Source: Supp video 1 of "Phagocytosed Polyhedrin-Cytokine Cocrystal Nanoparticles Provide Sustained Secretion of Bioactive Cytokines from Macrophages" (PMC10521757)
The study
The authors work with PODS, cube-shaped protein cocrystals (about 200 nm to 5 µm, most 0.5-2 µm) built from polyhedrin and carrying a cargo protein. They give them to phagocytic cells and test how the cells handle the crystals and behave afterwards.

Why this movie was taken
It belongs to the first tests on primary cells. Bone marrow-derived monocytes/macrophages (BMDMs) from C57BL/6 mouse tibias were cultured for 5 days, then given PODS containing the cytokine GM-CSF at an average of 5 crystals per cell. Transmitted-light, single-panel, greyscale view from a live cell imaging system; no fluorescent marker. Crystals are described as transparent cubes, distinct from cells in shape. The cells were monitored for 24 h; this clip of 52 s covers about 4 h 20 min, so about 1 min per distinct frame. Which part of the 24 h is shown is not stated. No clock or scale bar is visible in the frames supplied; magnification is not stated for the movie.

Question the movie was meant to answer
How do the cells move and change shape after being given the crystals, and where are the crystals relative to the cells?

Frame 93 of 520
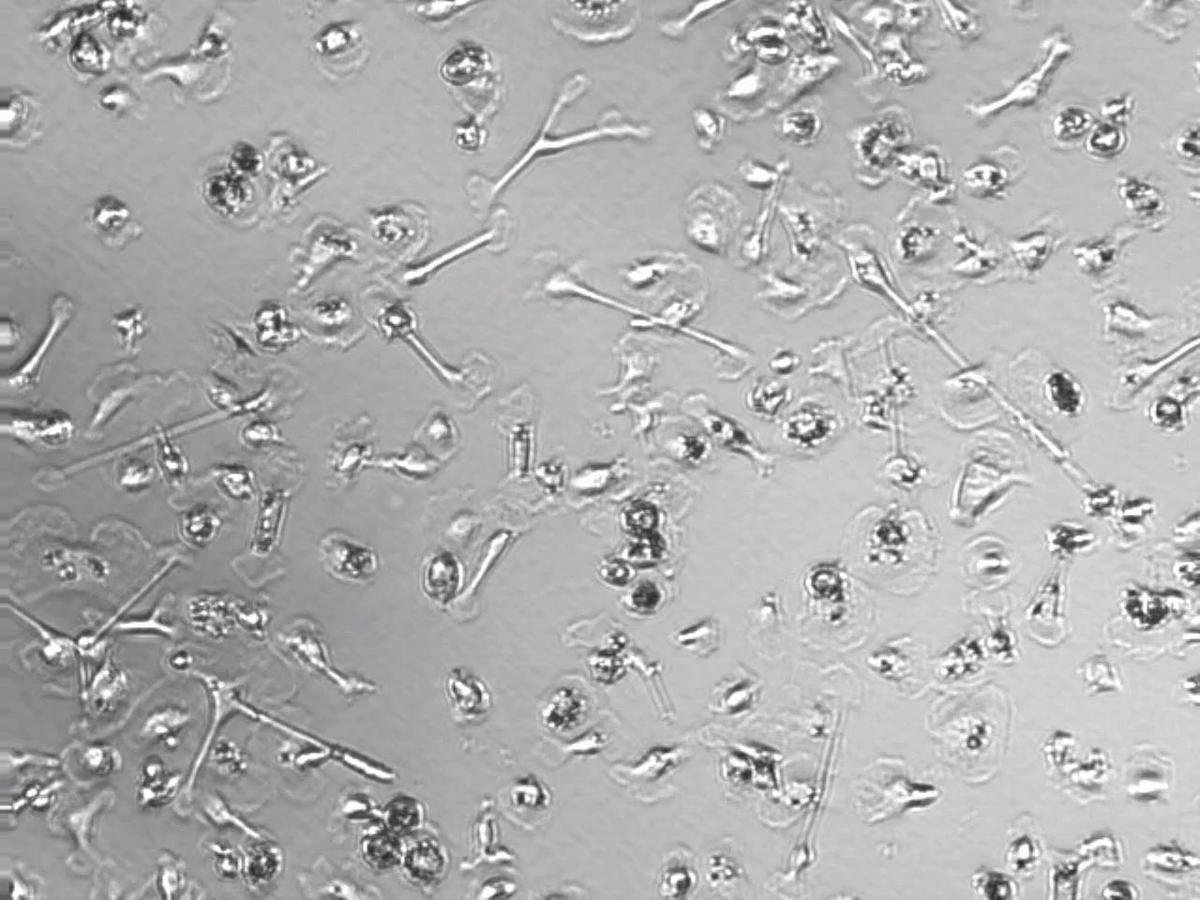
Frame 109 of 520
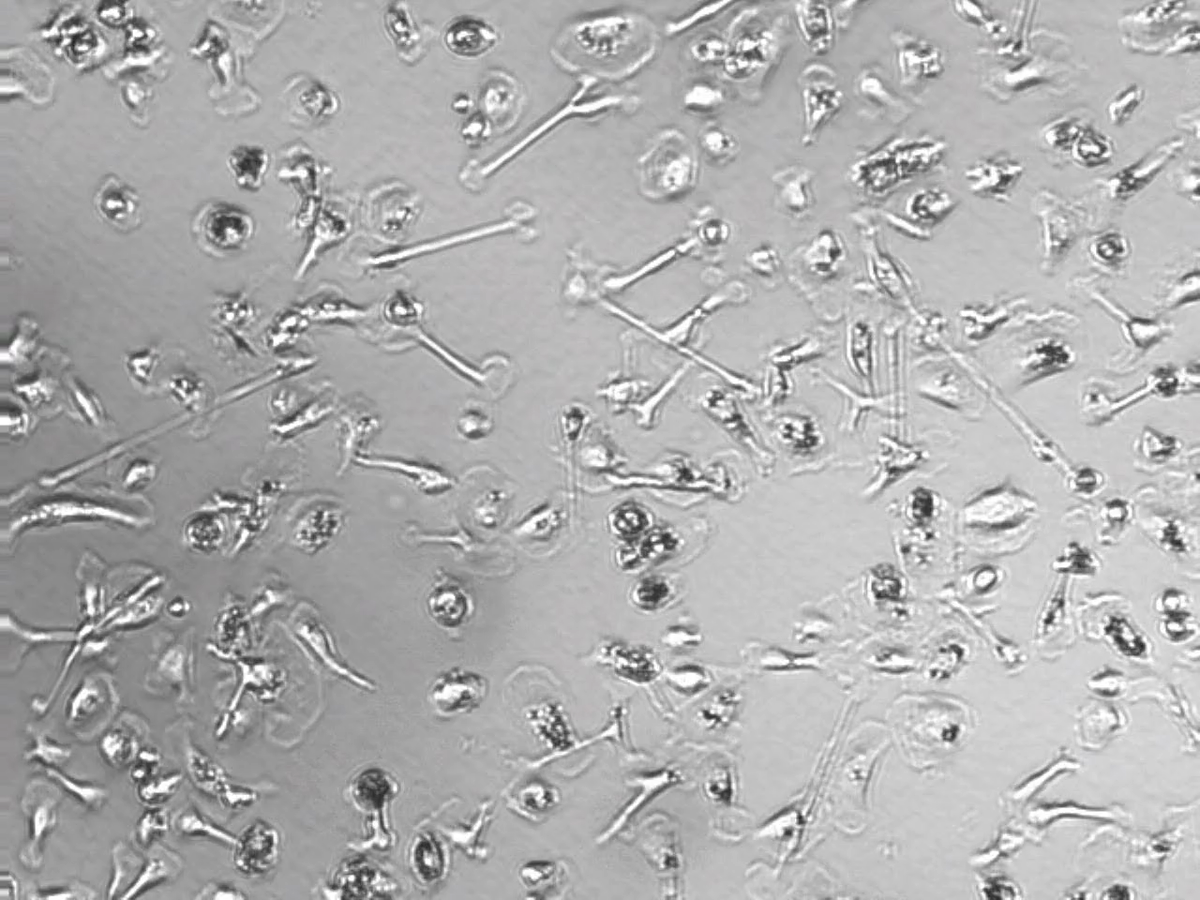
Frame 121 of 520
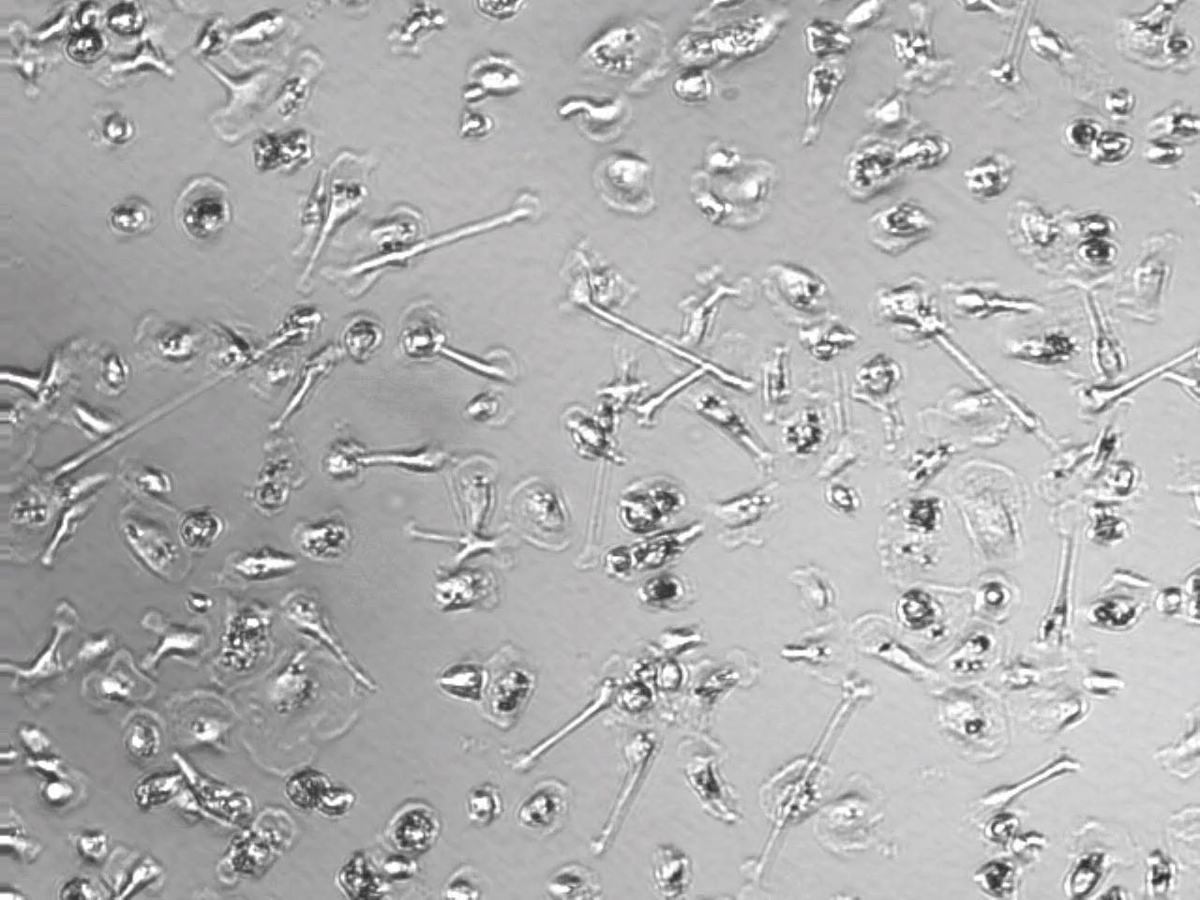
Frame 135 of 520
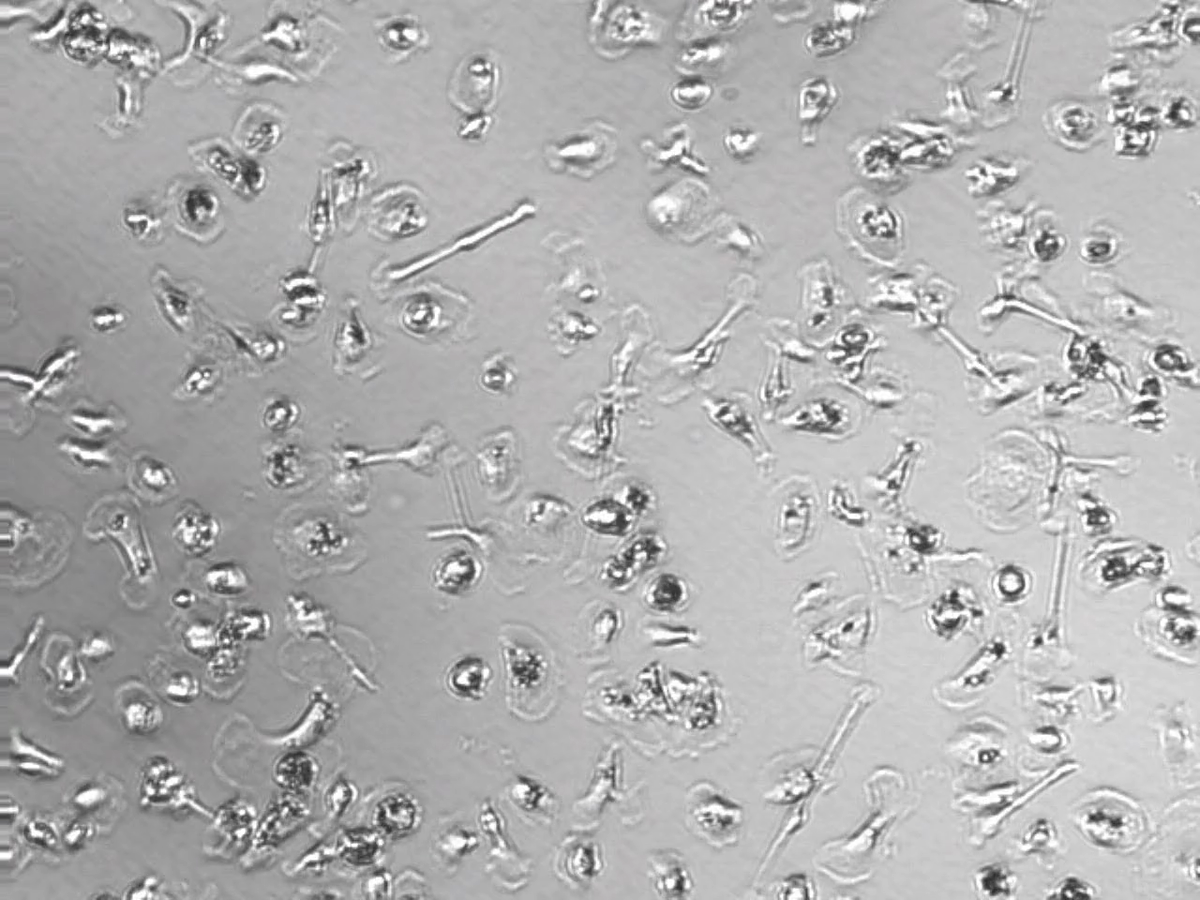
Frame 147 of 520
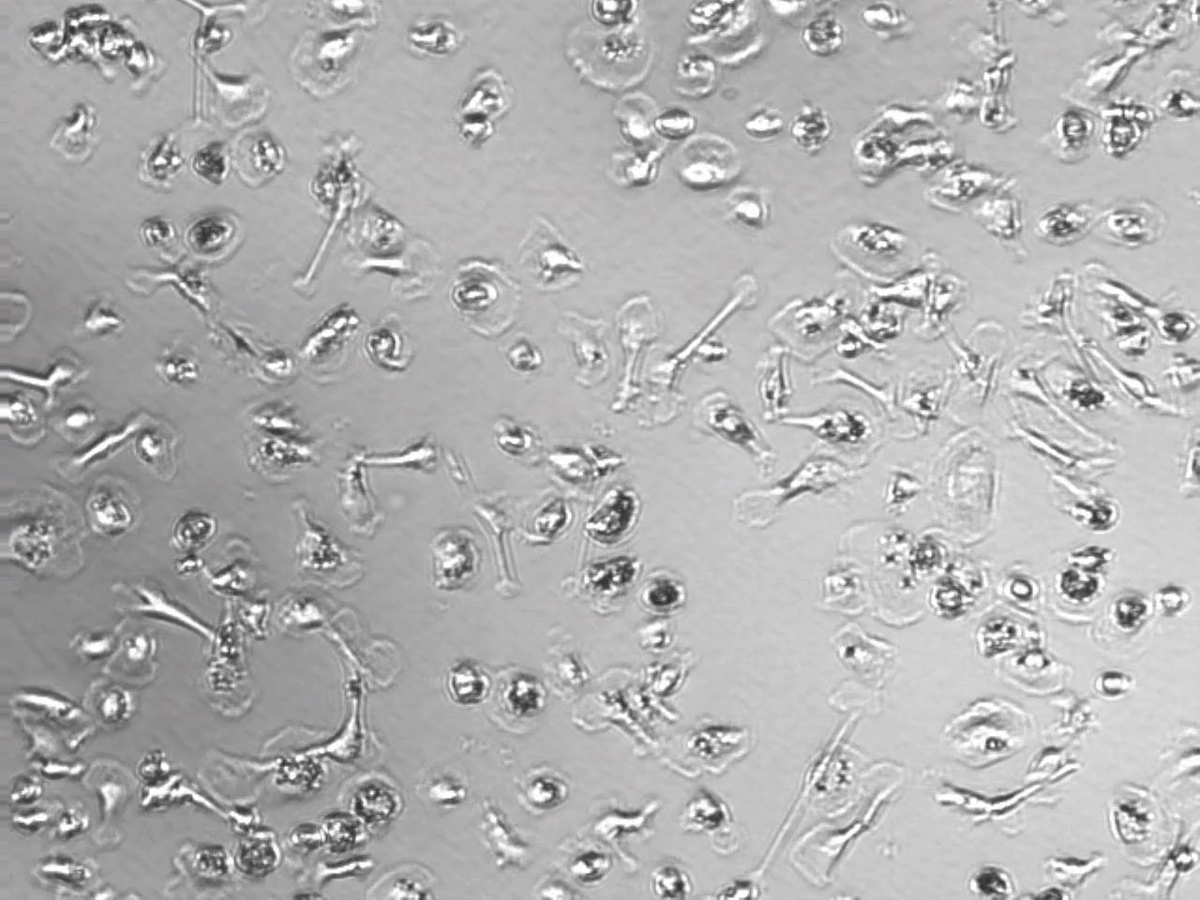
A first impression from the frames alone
The broad pale cell folds along different, sometimes nearly perpendicular, axes in successive contractions. Its long axis or ridge runs side to side at frame 104, lengthwise at 119-121 and 147-163, side to side at 178-181, lengthwise at 208, side to side at 371-385, oblique at 400, lengthwise at 459 and side to side at 483. Between folds it is a disc. A cell merely polarising to migrate should keep an axis, but this one cycles with little net travel. Inference: a contractile zone may move round the perimeter, or each contraction may reset polarity. Some intermediate folds are not sampled.

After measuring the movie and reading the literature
Changing fold axis follows one macrophage's crawling direction
In one crystal-free macrophage, the dark 'fold' lines lie crosswise to the direction in which the cell is crawling, so the axis changes because the cell keeps turning, often where neighbouring cells crowd the space ahead.

Tests that failed or are missing come first. The ridge-motion link is not detectable after frame 400, where other cells overlap the target. Whether the dark line is specifically the trailing edge is not significant when counted by episode (9 of 12, or 12 of 18 at a lower threshold). Cell area could not be measured reliably. The main tests cover one cell, and no marker or untreated control exists.

The first reader saw a broad, pale, crystal-free macrophage whose fold axis changes repeatedly, and inferred a contractile zone moving round the edge or a polarity reset at each contraction. The changing axis is real. Close-ups indicate one cell throughout, and a line filter recovers most of the listed orientations. Duplicated frames and drift do not explain it.

The argument that the cell does not travel is wrong. It covers about 1,237 px for 124 px net, in straight runs visible as sloping bands in kymographs. Before frame 400 its motion is crosswise to the ridge: mean |cosine| 0.84 to 0.93 over 219 to 55 frames, against about 0.60 for time-shifted data, whose maximum is 0.77. Motion was measured by a template tracker, restarted from hand-placed centres. The axis therefore changes with crawling direction. The strongest lines tend to lie behind the motion, as in a half-moon cell, but several do not. There is no right-angle rule: 8 of 21 jumps exceed 60 degrees, just as in shuffled order.

The cell often doubles back. Velocity autocorrelation is about -0.5 at 20 frames and +0.24 at 40, beyond the 1% level of simulated random turning (-0.27). Recovery comes from the second half (+0.51); the first half shows none (0.00). A new test points to neighbours: the space ahead was more crowded at run end than mid-run in 17 of 22 runs, weakening to 14 of 22 farther out. That test may include the cell's own lamella, but it lowers the case for an internal clock. Pooled tracks in either movie do not reverse, and the one candidate in video 2 did not match.

The paper passages and figures I opened, including Supp fig 2, do not discuss this. Run-and-reversal crawling is known in MDCK cells (PMC8257581). What is left is a description of one macrophage, so I score interest low. Tracking many pale and loaded cells at low density would test whether reversal persists without neighbours.

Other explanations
1. First reader: contractile zone moving round the perimeter, or each contraction resetting polarity, about 0.07 as an alternative to crawling. For: ridge angle drifts in places (f390-405, f505-515), the cell passes near-disc and lens stages, and several strong ridges are not at the rear. Against: crosswise link with motion, kymograph translation, jumps no different from shuffled order. A reset of polarity within a crawling cell is not excluded; its molecular cause cannot be tested here.
2. Perpendicular rule: about 0.03. For: f103-121. Against: 8 of 21 jumps exceed 60 deg, as in shuffled order.
3. Turns prompted by neighbours (compatible with the main explanation): about 0.5 as a main contributor, raised from 0.25 after the new test. For: end > mid crowding in 17 of 22 runs. Against: weaker in farther rings (14 of 22), the nearest ring may include the cell's own lamella, run ends were defined by the turn, and some turns look contact-free (f308 coverage 0.04; f223-232).
4. Internal or footprint-driven reversal clock: about 0.1. For: second-half autocorrelation -0.66/+0.51. Against: first half has no recovery (0.00 at 40), crowding, n = 1.
5. Optics, drift, splicing: under 0.02; time-shift nulls keep the optical bias.
6. Wrong cell at some point: about 0.04, mainly after f400.

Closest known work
Nearest opened: PMC8257581 (keyword passages): isolated MDCK cells run at constant speed, reverse and pass through a spread stage, attributed to footprints. Same: runs, reversal, spread stage. Differs: epithelial, mainly on adhesive lines, isolated, much longer periods.
PMC8666840 (keyword passages): Dictyostelium switching among fan-shaped, oscillatory and amoeboid modes. Same: fan-shaped crawling, periodic spreading. Differs: oscillatory cells spread to the whole perimeter at once.
Abstracts only: PMC7380942 (Rho/Rac waves), PMC10881148 (macrophages less persistent on laminin), PMC5206284 (bistable lamellipodial fragments).
Left as new: only a description of this pattern in one macrophage; no new mechanism.

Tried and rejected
Polar outlines leaked into neighbours; area and long-axis plots not obtained. Ridge-strength periodicity: none clear. Perpendicular rule: not above shuffled order. Rear-side claim: narrowed, since episode counts 9/12 and 12/18 are not significant. Ridge-motion link after f400: absent. Population reversal: pooled autocorrelation at lag 20 is 0.09 (main) and 0.03 (video 2); individual noisy tracks below -0.25 do occur (25% and 12%). Possible repeat in video 2: not a match by eye.

